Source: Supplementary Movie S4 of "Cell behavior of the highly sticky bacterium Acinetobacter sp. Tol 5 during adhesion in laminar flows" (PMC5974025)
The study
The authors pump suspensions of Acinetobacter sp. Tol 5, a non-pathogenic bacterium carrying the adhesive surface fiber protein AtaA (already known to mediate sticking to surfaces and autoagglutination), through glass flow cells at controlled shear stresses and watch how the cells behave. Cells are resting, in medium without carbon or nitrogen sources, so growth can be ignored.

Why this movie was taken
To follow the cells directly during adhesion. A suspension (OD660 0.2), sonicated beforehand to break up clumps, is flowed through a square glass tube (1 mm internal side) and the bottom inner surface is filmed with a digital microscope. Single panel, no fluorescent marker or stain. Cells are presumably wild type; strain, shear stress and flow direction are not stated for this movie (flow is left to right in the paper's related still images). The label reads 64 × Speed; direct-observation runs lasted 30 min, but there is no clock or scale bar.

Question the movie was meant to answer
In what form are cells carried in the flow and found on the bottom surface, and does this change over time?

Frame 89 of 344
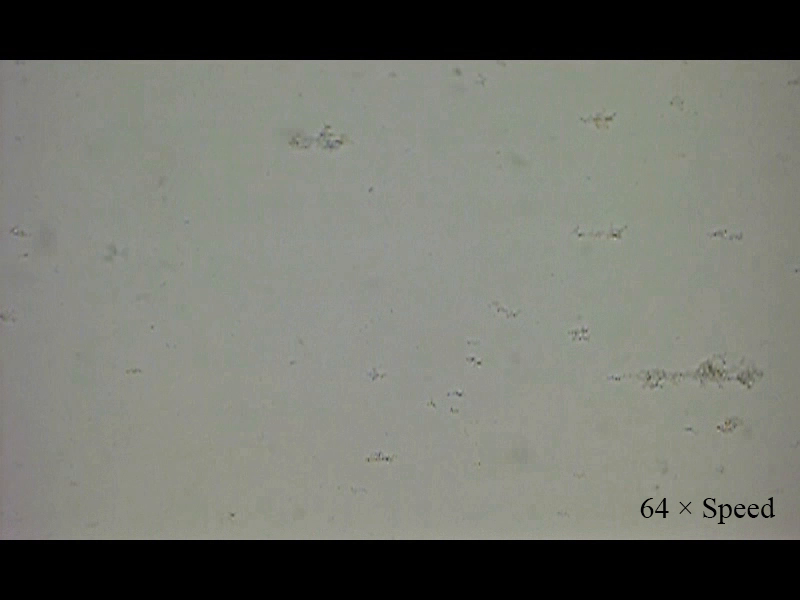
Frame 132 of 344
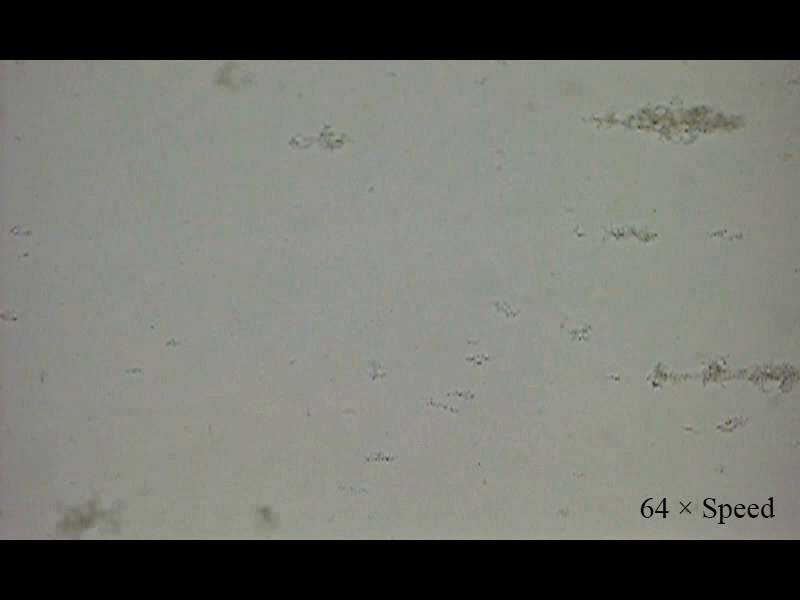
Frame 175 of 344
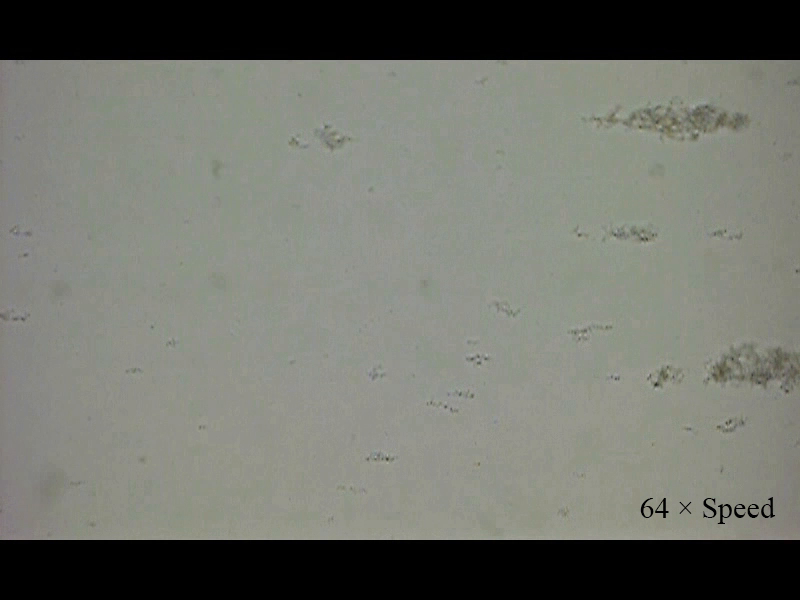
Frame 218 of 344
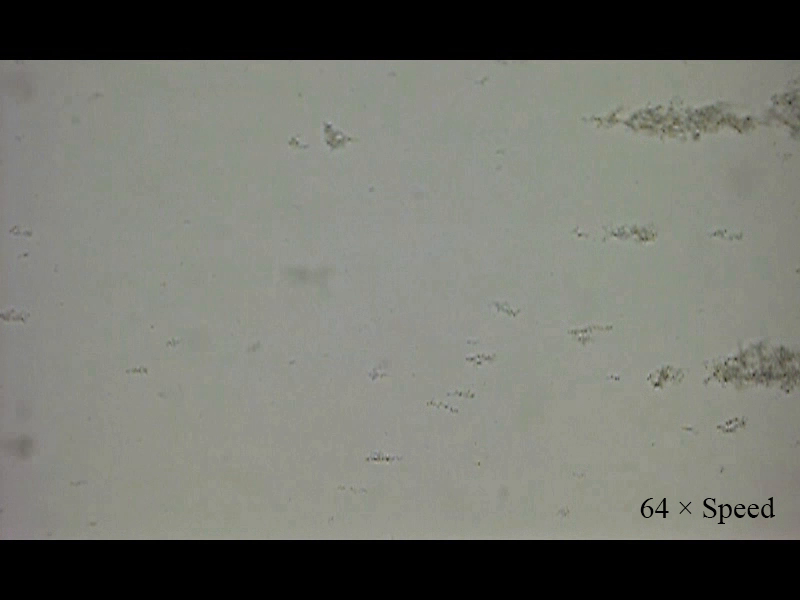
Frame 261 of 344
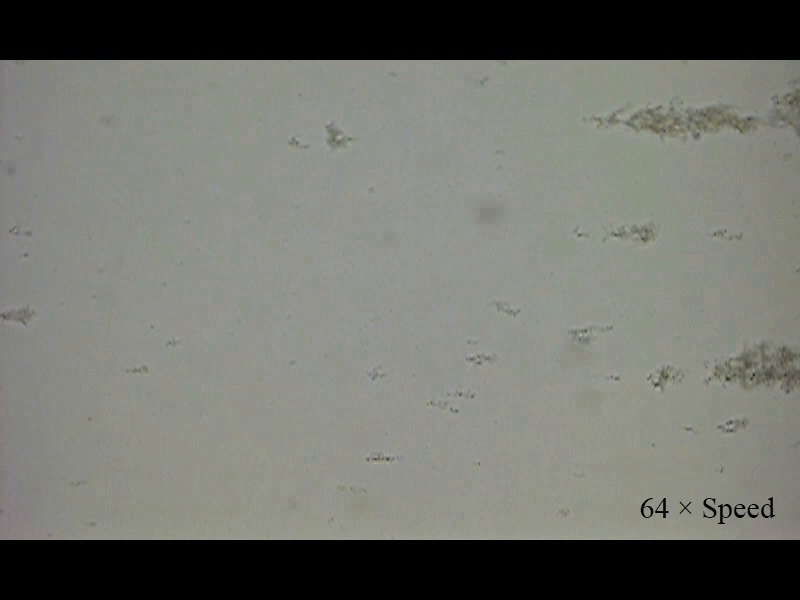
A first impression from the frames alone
Links repeatedly fail just downstream of a seed that stays on the glass. Seen: at several sites the thin link between a small upstream seed and its captured body parts while the seed keeps its position (notes record frames 62, 94, 102, 160, 169 and 298). Established: AtaA mediates both adhesion to surfaces and autoagglutination. Inference: cell-glass holds may be stronger than the cell-cell links in a thin neck, so the aggregate fails cohesively and leaves footholds. Geometry could also explain it, because the neck carries the drag of the whole body while a flat seed feels little.

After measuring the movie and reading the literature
Clumps snap off but leave their first footholds
In one movie of a sticky bacterium in flow, five links inside growing clumps broke and in all five the upstream piece stayed on the glass, but the movie cannot show whether cells hold glass more strongly than they hold each other.

The tests that would decide the mechanism (matched-load forces, shear steps, replicates) cannot be run on this movie, so only the observation is settled.

Clumps of Acinetobacter sp. Tol 5 land on glass, catch further clumps and grow downstream. The first reader saw links break just behind an upstream seed that stays put. That is real: five failures at four sites in one movie, at frame 62 (A), 93-94 (B1), about 157-172 (B2), 168-186 (D) and 294-302 (C). In five of five the upstream piece stays afterwards. Three of four original seeds were fixed throughout; the C tail was dragged 2.5 px before its break. Frame 102 is not a separate break. The clearest event is B1, where a strand one or two cells wide lets go beside the seed and folds into the hub by the next frame.

A census found no abrupt loss of a stable attached object and recovered ten of ten erased controls. Two tiny specks faded slowly. The census cannot see contacts shorter than about 16 frames, or sliding.

That glass holds beat cell-cell holds does not follow: a flat patch is compared with a thin link under unmatched drag, and bodies also shift along the glass (A about 8 px in one frame). The alternative offered, that the neck carries the whole body's drag, is also too simple, because no body is seen swept away. Speed rises briefly at breaks (B1 0.08 to 0.25 px per frame), but equal or faster creep occurs without a break, so this only suggests that links bore load. Four of five bodies come nearly to rest in view; C still creeps, and B runs past the image edge. The best account, inferred, is local failure inside a creeping clump with several anchors.

The paper states 'breakage' at 9.46 mN m-2, and its Figure 4 shows a body lost with tail and hub left behind, without comment. Figures 4, 6 and 7 were viewed; Figures 1-3, 5 and S1-S3 were read as captions only. The other three movies show no break but are not a fair test. Local necking of floc streamers after creep and cohesive failure of sheared biofilm are known; an unopened abstract reports chains held by another such adhesin fragmenting at cell-cell junctions. This is a new case of a known kind. What is left is that in these five events the body stayed in view, and one gap was bridged again at frame 291.

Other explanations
1. Cell-glass holds are intrinsically stronger than cell-cell holds (about 18% as main cause). For: 0 abrupt losses from glass against 5 link failures. Against: bond number and drag are unmatched. Bodies also shift along the glass: A about 8 px in one frame, B hub 6.7 px, and the C tail 2.5 px while linked, so glass holds may yield too, if those parts were touching glass (not shown).
2. Body and seed were never firmly joined; the body is a separately adhered clump that moved (about 10%; most open for A, where the link lasted only about 3 frames). Against: continuous strands at B1 and C, and retraction at B1.
3. Artefact of drift, focus or splice (about 2%). Against: fixed neighbours, no duplicate frames, events at different times; the jump at frames 44-46 precedes all events.

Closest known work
Nearest opened: PMC4997318 (passages): floc-mediated streamers creep, then fail by localised necking far from walls, leaving the structure almost intact on either side. Same: creep, local failure, remnants left. Differs: EPS streamers on pillars, no AtaA. Left as new: only that this occurs in non-growing AtaA clumps on flat glass and that the downstream body stays in view (5 of 5).
PMC5974025 (source, opened): same system; breakage stated, upstream residue visible in Figure 4, failure site not analysed.
PMC5658628 (passages): sheared staphylococcal biofilms fail cohesively and not at the substratum. Differs: transfer assay of grown biofilm.
PMC13534694 (abstract opening only; not opened): EibG, also a trimeric autotransporter adhesin, makes E. coli chains that resist detachment in flow but fragment at cell-cell junctions. Very close in kind and may leave less new; chains there arise by growth.
PMC10875045, PMC5516326 (abstract openings only, not opened): AtaA adhesion preference and reversible immobilisation; no cell-glass against cell-cell force in those openings.

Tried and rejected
Frame 102 as a separate break: only rearrangement. Field drift as cause: rejected. Speed jump as proof that the link bore load: not accepted, because equal speeds occur without a break. First tracking run lost subpixel motion at template refresh, so speeds come from a check. First crops used a wrong row offset and partly missed the sites; repeated in checks. C tail at frame 188: rearrangement in place, not loss. S1 difference map: gains and in-place changes, no clean break.

